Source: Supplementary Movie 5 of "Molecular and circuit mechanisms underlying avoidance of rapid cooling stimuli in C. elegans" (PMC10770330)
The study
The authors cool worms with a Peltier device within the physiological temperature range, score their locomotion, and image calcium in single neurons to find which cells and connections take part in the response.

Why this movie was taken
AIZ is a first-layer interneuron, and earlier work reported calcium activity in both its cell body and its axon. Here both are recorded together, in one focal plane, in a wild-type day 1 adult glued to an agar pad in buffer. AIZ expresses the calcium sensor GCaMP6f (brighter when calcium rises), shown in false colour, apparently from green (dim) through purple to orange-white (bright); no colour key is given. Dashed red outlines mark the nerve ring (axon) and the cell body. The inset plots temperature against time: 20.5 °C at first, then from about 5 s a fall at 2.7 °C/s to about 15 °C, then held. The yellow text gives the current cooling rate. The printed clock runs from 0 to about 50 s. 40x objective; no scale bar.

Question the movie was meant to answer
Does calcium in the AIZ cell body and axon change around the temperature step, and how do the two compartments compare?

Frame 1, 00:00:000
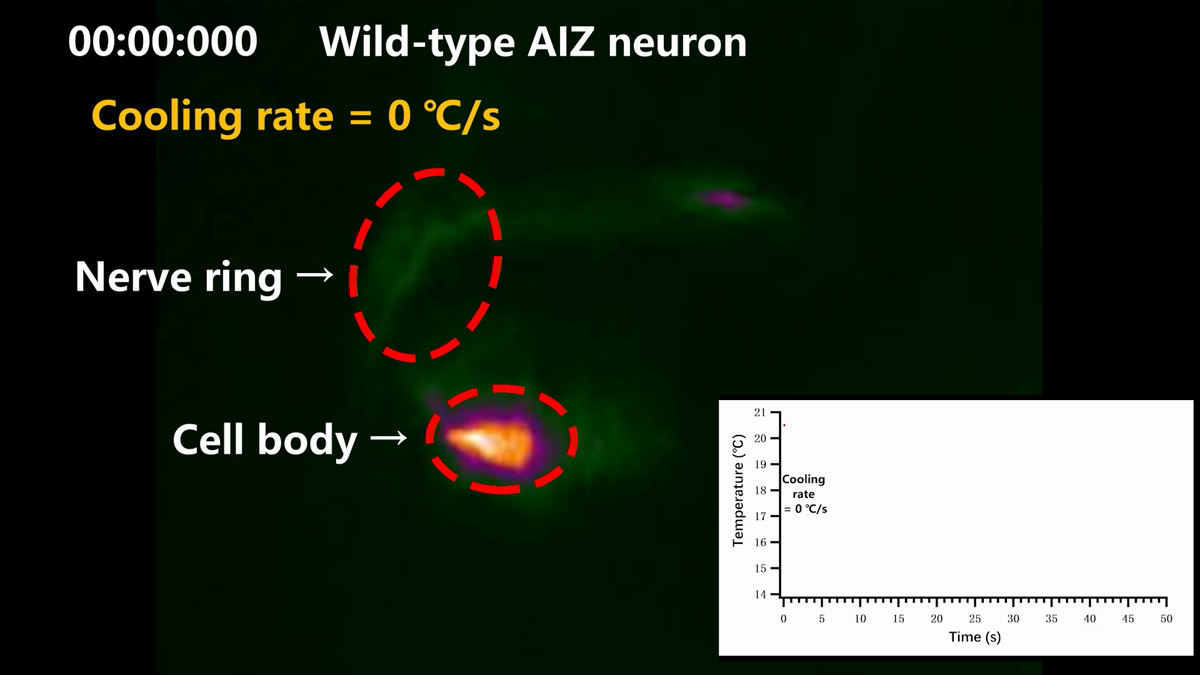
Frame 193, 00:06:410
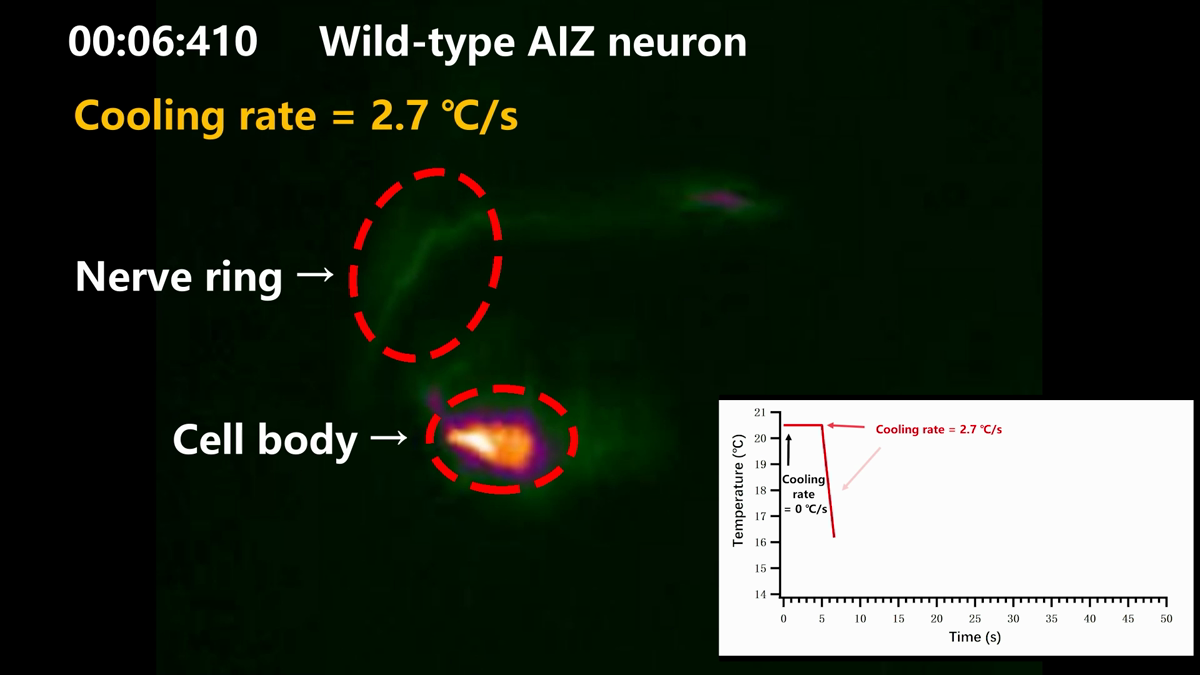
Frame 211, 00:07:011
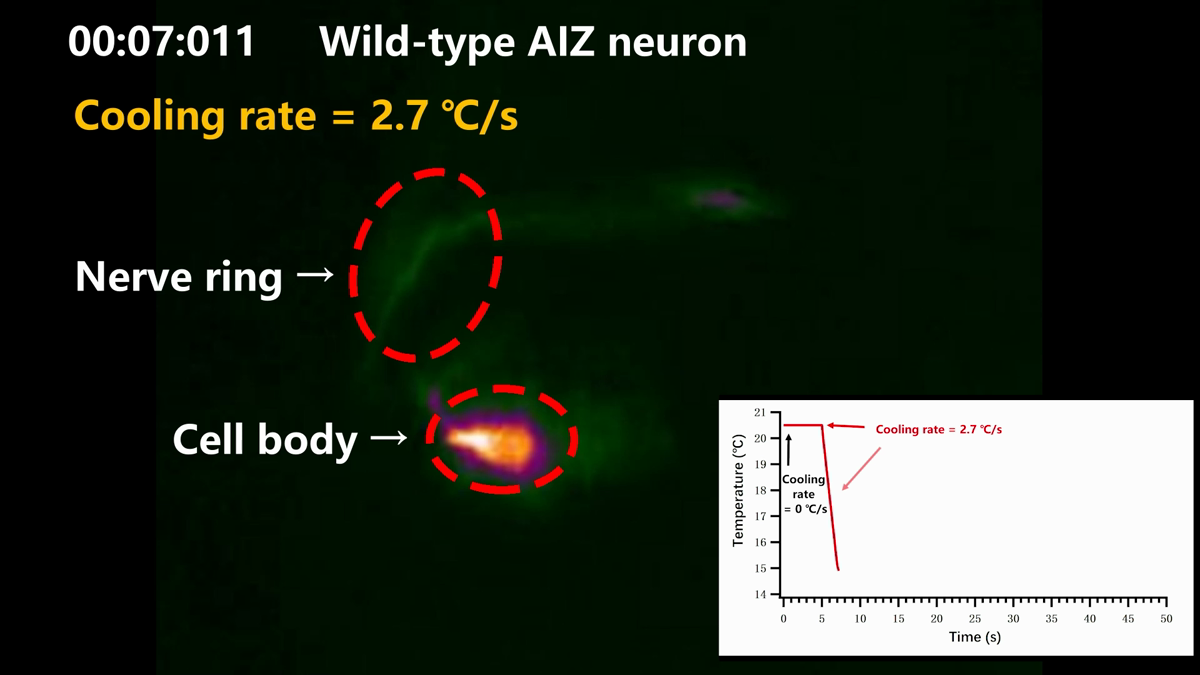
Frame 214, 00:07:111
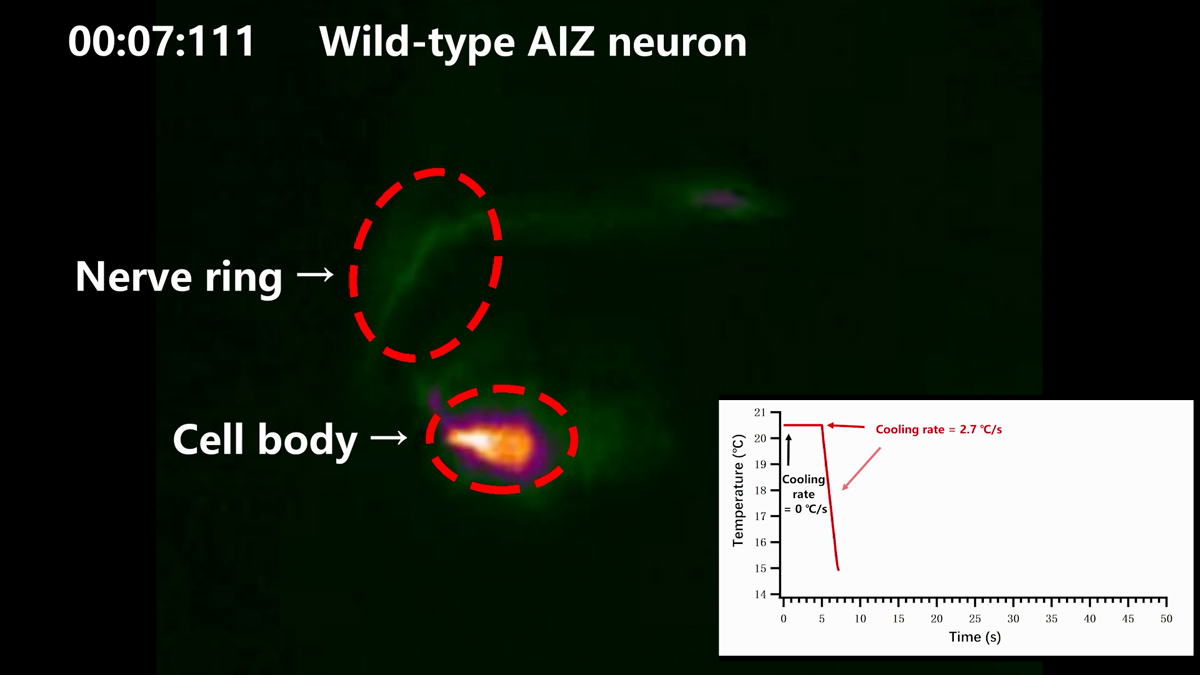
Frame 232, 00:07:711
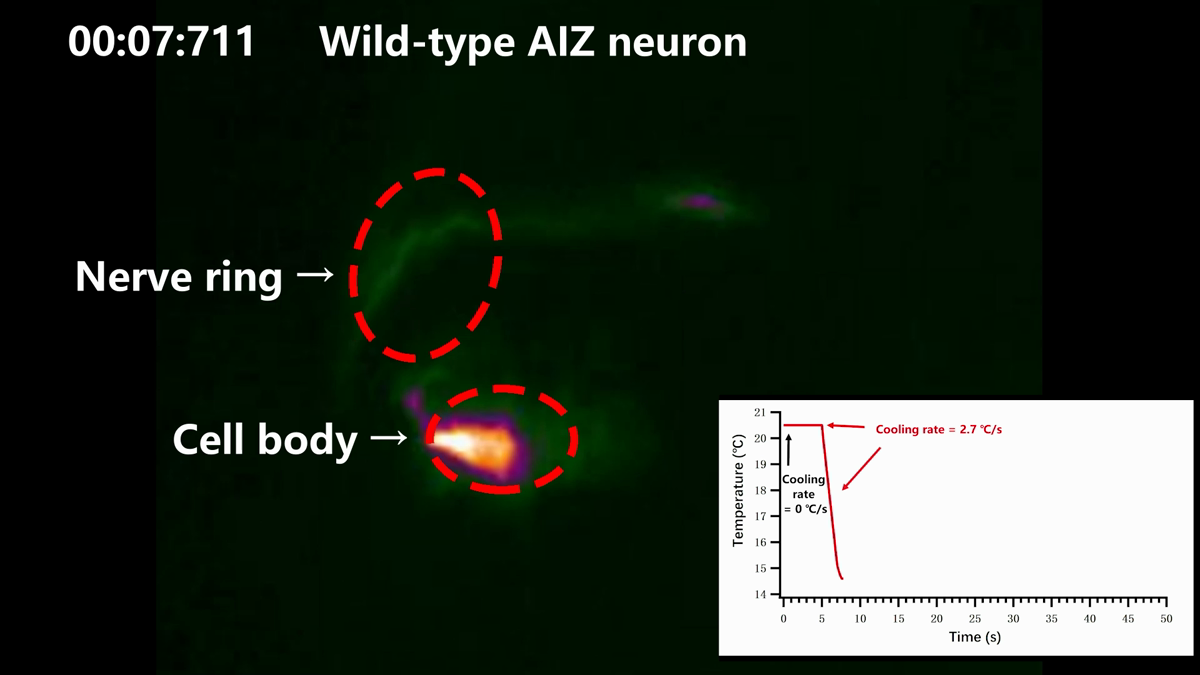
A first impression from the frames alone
The axon may pass through focus, which could shape its apparent calcium transient. Frames: the axon is soft at the start, sharpens before any cooling, is a thin crisp line around 7 to 11 s, then broadens and softens from about 12 to 13 s while the soma outline stays fairly sharp. This sequence suggests a slow axial or tilting movement that carries the thin axon through best focus near the time of the calcium peak. Inference: part of the axon's rise and its early return by 13 to 14 s could be optical. The bright soma would be less affected, so the difference in recovery between compartments may be exaggerated.

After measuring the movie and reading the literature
Axon image broadens after calcium peak
In the one AIZ recording shown, the axon's image doubles in width about four seconds after its brightness peaks, so a change of focus or tilt may exaggerate the later part of the signal's fall, although some sharpening near the peak means an optical share of the rise cannot be excluded.

Missing tests first: a red reference, z-stack or raw files would decide this, and none is available. Everything below comes from one AIZ animal shown in compressed false colour.

AIZ's axon runs in the nerve ring. The first reader suspected that it drifted through best focus at its calcium peak, so that its rise and quick recovery were partly optical. The late broadening is real: axon width is about 14 px before cooling, 18 px at 9.5-12.5 s and 31 px at 14-20 s, with the main step at 13.2 s. A neighbouring horizontal process does the reverse, from 31 to 16 px, which I infer reflects tilt or roll. The claimed sharpening before cooling is absent over 0-5 s.

Timing limits the optical account. Signal summed across the axon peaks at about +0.44 and has lost 54% of that rise by 12.3 s, before the main broadening. From 12.3 to 13.5 s, artificial blur to the observed width predicts a 19% loss in the core but 2.6% in the wide sum; the measured losses are about 14% and 8%. A tight region of interest would thus be more misled than a wide one.

Three results go against a clean separation. Near the peak the axon's right flank becomes steeper (9.5 to 6.2 px, still 7.2 px with a compressed colour key), and the horizontal process narrows during the rise (p 0.009, 5 images). The worm moves 45-62 px then, and the process and blob brighten too. So an optical share of the rise cannot be excluded. Finally, the flank does not soften while width doubles at 14-20 s, so the broad band may be a second strand rather than simple blur.

Other movies: neurites broaden in 2 of 3 opened, including movie 3, described as having no calcium response; the RIA fit is unreliable and goes the other way. Slow fading is also seen: movie 3 soma light falls to about 36%, while Fig. S1k is flat. Why they differ is unknown.

The paper says soma and axon were in the same focal plane and plots a faster axon return in Fig. 3d, n=5. I found no focus or motion correction in its Methods. Movement artefacts are known in worm imaging. This is a caution about one movie, mainly after about 13 s. It is not a new biological finding and does not show that Fig. 3d is wrong.

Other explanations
(a) Reader's full claim, best focus at the peak making much of both rise and early return: about 0.2. For: steeper flank at the peak and process narrowing during the rise. Against: FWHM and width-summed signal rise together over 7.5-9.5 s (rho +0.79, n=7 images); pixels above 0.75 go from 12 to 24.
(b) Movement or haze contributes to the rise: about 0.35, not exclusive. For: 45-62 px shift; horizontal process +0.24 and right-hand blob +0.08 rise too. Against: n=5 published means rise in both compartments; these structures may belong to the active cell.
(c) A second strand or branch coming into view explains the broad band: about 0.3. For: unchanged flank. Against: simultaneous opposite narrowing elsewhere, which either kind of roll could however produce.
(d) Bleaching or general light loss contributes to the long decline: about 0.8. Movie 3 thresholded soma light falls to about 36%; in AIZ, soma reaches -0.51 and axon -0.61.
(e) Colour-key artefact: affects widths and flank near the peak; cannot explain the doubling after 14 s, when the axon is mostly green again.

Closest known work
Nearest opened: PMC9518861, motion artefacts in two-channel C. elegans imaging; calcium-insensitive GFP and RFP fluctuate together in moving worms. Same: movement can mimic neural signals. Differs: moving worms, whole-brain cell bodies, no axon-soma comparison or cooling. Left as new: only the caution for this one movie. PMC10770330 (source, opened) reports the compartment difference, not focus. PMC8439659 and PMC6325537 (not opened, listings only) concern movement decoding and RIA head orientation. No direct match in the searches.

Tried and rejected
Green channel alone for the AIZ axon: fails once the axon turns purple. Late Gaussian widths and areas: unstable. Width-intensity correlation over 0-16 s (+0.60): confounded by time. First neurite fit in movie 4 failed; repeated on raw green. My earlier statement that there is no optical change at the rise was withdrawn after a check. Whole-field light loss (corner background 16 to about 8) cannot be excluded but does not give opposite width changes. Pad contraction on cooling: not testable.

